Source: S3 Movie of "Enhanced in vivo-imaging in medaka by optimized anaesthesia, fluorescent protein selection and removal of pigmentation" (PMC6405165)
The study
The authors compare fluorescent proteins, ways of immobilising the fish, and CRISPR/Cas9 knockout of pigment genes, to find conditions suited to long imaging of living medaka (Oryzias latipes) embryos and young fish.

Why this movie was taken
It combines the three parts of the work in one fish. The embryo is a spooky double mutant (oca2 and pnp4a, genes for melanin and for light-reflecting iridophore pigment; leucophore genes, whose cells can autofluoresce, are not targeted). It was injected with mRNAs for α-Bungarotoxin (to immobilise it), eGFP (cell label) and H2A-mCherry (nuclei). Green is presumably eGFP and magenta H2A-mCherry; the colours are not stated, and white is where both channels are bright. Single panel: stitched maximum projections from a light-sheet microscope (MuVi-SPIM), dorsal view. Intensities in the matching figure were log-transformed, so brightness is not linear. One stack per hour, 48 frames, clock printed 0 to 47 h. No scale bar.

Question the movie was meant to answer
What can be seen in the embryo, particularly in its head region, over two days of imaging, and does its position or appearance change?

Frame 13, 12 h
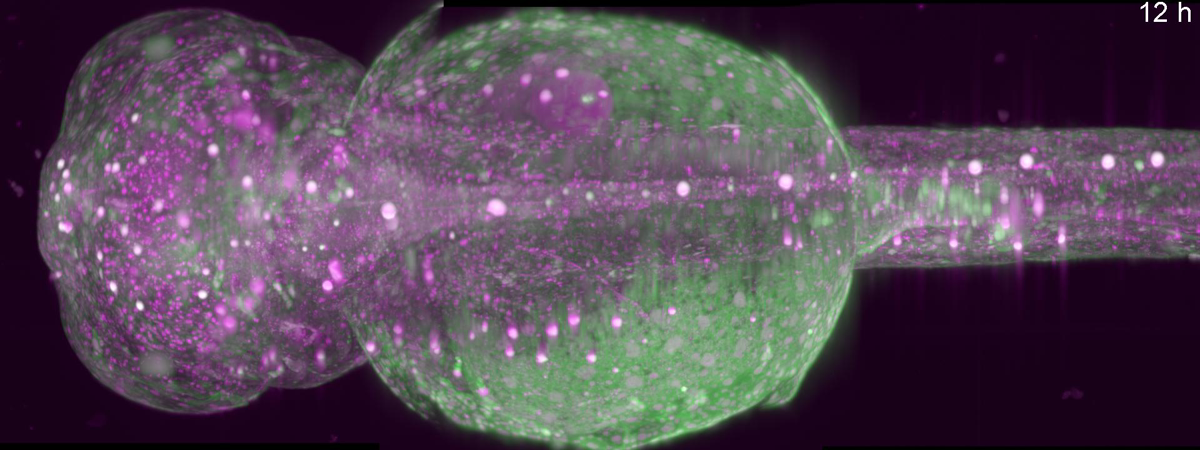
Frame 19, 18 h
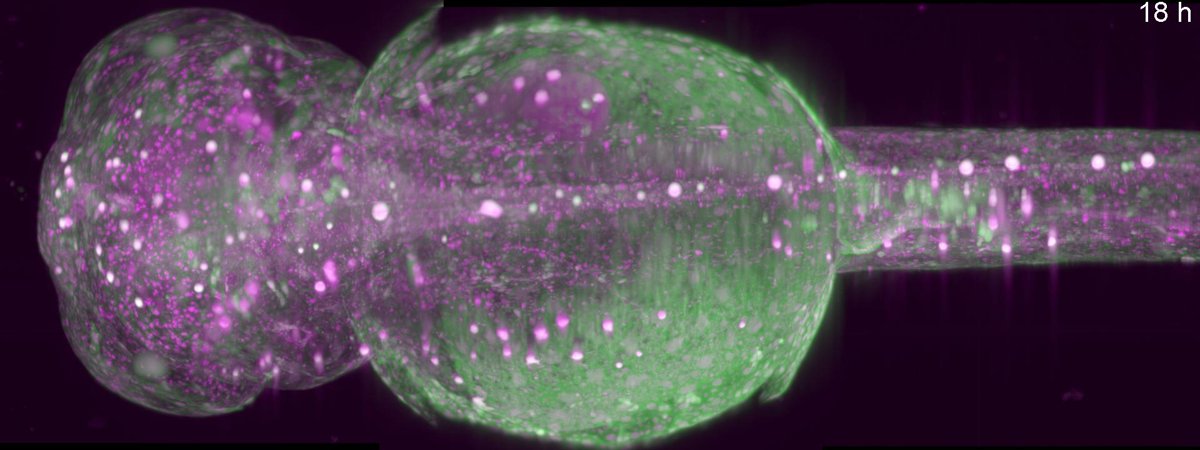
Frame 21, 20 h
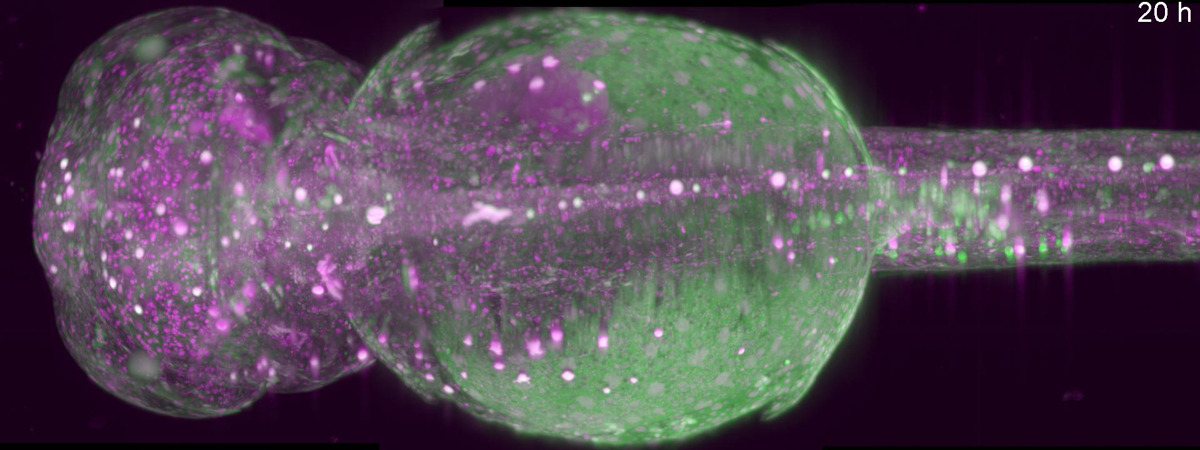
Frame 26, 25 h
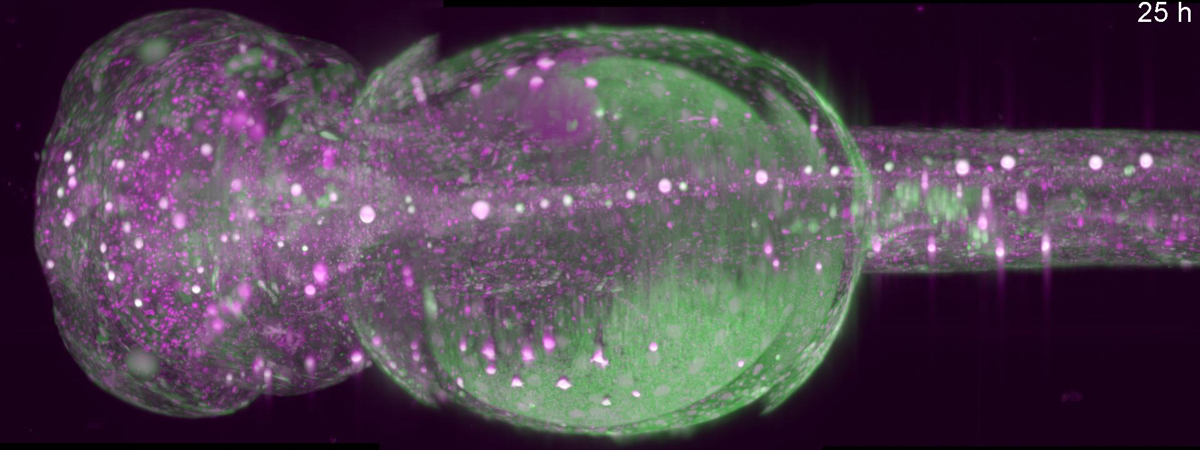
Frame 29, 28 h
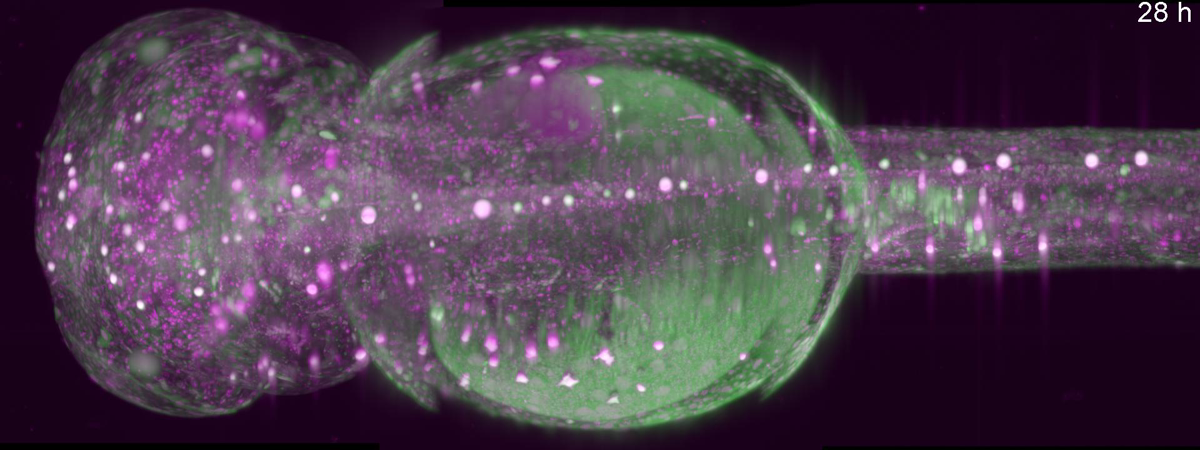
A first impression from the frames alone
Pigment dispersal, yolk spreading and body shift coincide at 20 h. Seen: in the hour when the yolk sac spreads and the tail moves back, the leucophore behind the hindbrain and one beside it branch; both are largely compact by 21 h. Extra eGFP-bright spots at the tail base also belong to that hour. Inference: one event may have affected the whole animal, such as a stress or oxygen pulse, a contraction, or an imaging pause with altered light. A pause would explain why cells return towards their 0 h state. The cell behind the hindbrain is already slightly elongated from about 13 h, so it may be the most sensitive one.

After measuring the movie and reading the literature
Fish slips; two neck pigment cells spread
At hour 20 of one movie a paralysed medaka embryo shifted abruptly in its mount, and 2 of 16 tracked pigment-type cells newly branched in the same image, but whether the shift caused this could not be shown.

Medaka leucophores move pigment within the cell, so a bright disc can become a branched star. Several bright cells in this movie, identified as leucophores by shape and brightness only, are stars at 0 h and discs by 1 h. The first reader proposed that at 20 h one whole-animal event spread pigment again, swelled the yolk sac and moved the tail.

The needed tests of cause cannot be run: there are no logs, no second fish and no deliberate nudge or dark pause. The test that could be run went against a general link. Over 46 hourly steps, the size of the tail's jump does not predict spreading of pigment in any of 10 cells.

What is seen is one mechanical event. From 19 h to 20 h the tail moves up to 21 px back, the head about 4 px forward, and projected body length rises 3%, the largest change in the movie. Opposite motion at the two ends argues against a stage or tile shift; straightening in depth could supply the length. The extra green tail spots are most simply motion ghosts: green and red stop matching there, and combed stripes appear, in that frame alone. A slip in the mount is the likely reading; slippage of paralysed zebrafish in agarose is published.

The pigment response is narrow. Two of 16 cells followed through the jump newly branch: B behind the hindbrain and one lateral cell, whose measured area includes a neighbour. Weaker enlargement without branching occurs in five more, in head, flank and ventral tail, the last within ghosted tissue. None of six dorsal midline trunk and tail cells responds, including two that were spread or irregular at 0 h. This argues against a whole-body pulse or a simple return to the 0 h state. B had grown for 18 h and had a process at 19 h, before the jump. The lateral cell recovered only by 23-24 h. Flank cells branch at many other times. The 43 h jump evoked no dispersal in B, though it is smaller and scarcely lengthens the fish.

The yolk edge moves with the tail at 20 h. A dark space between skin and yolk becomes clear at 21 h, after slight slits at 17-19 h. It may be a consequence, a cause or a gradual change.

The paper's passages, Fig 6 and S3 Fig do not mention the event. Its other movies cannot resolve it. I conclude that the slip is real and ordinary, the dispersal is real but local, and their connection is an untested coincidence in one fish.

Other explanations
1. Coincidence with cell-by-cell pigment movement (about 35% for the dispersal). For: B grew for 18 h first; L2 and L4 are branched in 6 and 11 frames, mostly away from the event (seen). Against: B's only branched frame after 0 h is this one, and 7 of 16 cells grow over 10% together.
2. A hormone, oxygen or nerve pulse (about 20%). For: the weak enlargement reaches head and flank cells. Against a whole-animal pulse: 0 of 6 dorsal midline trunk and tail cells respond.
3. Imaging pause or altered light (about 10%). For: several cells are dispersed at 0 h. Against: C672 (211 px, solidity 0.88) and D772 (461 px, 0.56) changed at 0 h but not at 20 h. Logs are unavailable, so it is not excluded.
4. Tilt, focus or motion blur (about 10% for the branching, more for the weak enlargements). Against: neck red-green offset is about 0 at 20 h and both channels show B branched. Motion blur is present in the ventral tail.
5. Yolk-sac fluid build-up or lost tension as the initiating event (about 20% for the shift). For: the gap grows and persists. Against: it becomes clear an hour after the shift.

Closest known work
Nearest: PMC4526548 (opened in passages): zebrafish given alpha-bungarotoxin mRNA slip within the agarose mount at about 24 and 47 hpf. Same: passive jump of a paralysed embryo in long imaging. Differs: zebrafish, associated with tail extension, pigment cells not reported there in the passages read.
PMC7593555 (opened in passages): killifish fluorescent leucophores aggregate with melatonin; it cites Iga 1978 that potassium disperses medaka leucophores. Same: reversible leucophore pigment movement. Differs: chemical treatment, no displacement.
PMC6945022, PMC3974636, PMC5886393 (not opened; title and abstract openings): pigment cell development, not pigment movement.
Left as new: only the coincidence, in one medaka, of a slip with branching in 2 of 16 cells. That noradrenaline disperses medaka leucophores is from memory, not found.

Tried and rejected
Tail jump against leucophore area over all hours: no positive link in 10 of 10 cells. Background registration and 3 of 4 template patches were unusable (dark, clipped; correlation 1.00 at arbitrary shifts). Dark pits on the yolk do not mark the event (26.6 to 39.5 per mille, but equally large swings elsewhere). Position-binned area change was too sparse. Blood flow starting at 20 h as the source of the stripes: the combs are strong in that frame only, so motion during the scan is simpler; flow is not excluded. L1-L4 were first lost at the jump; with a predicted shift L2-L4 were recovered. Other searches found nothing closer.

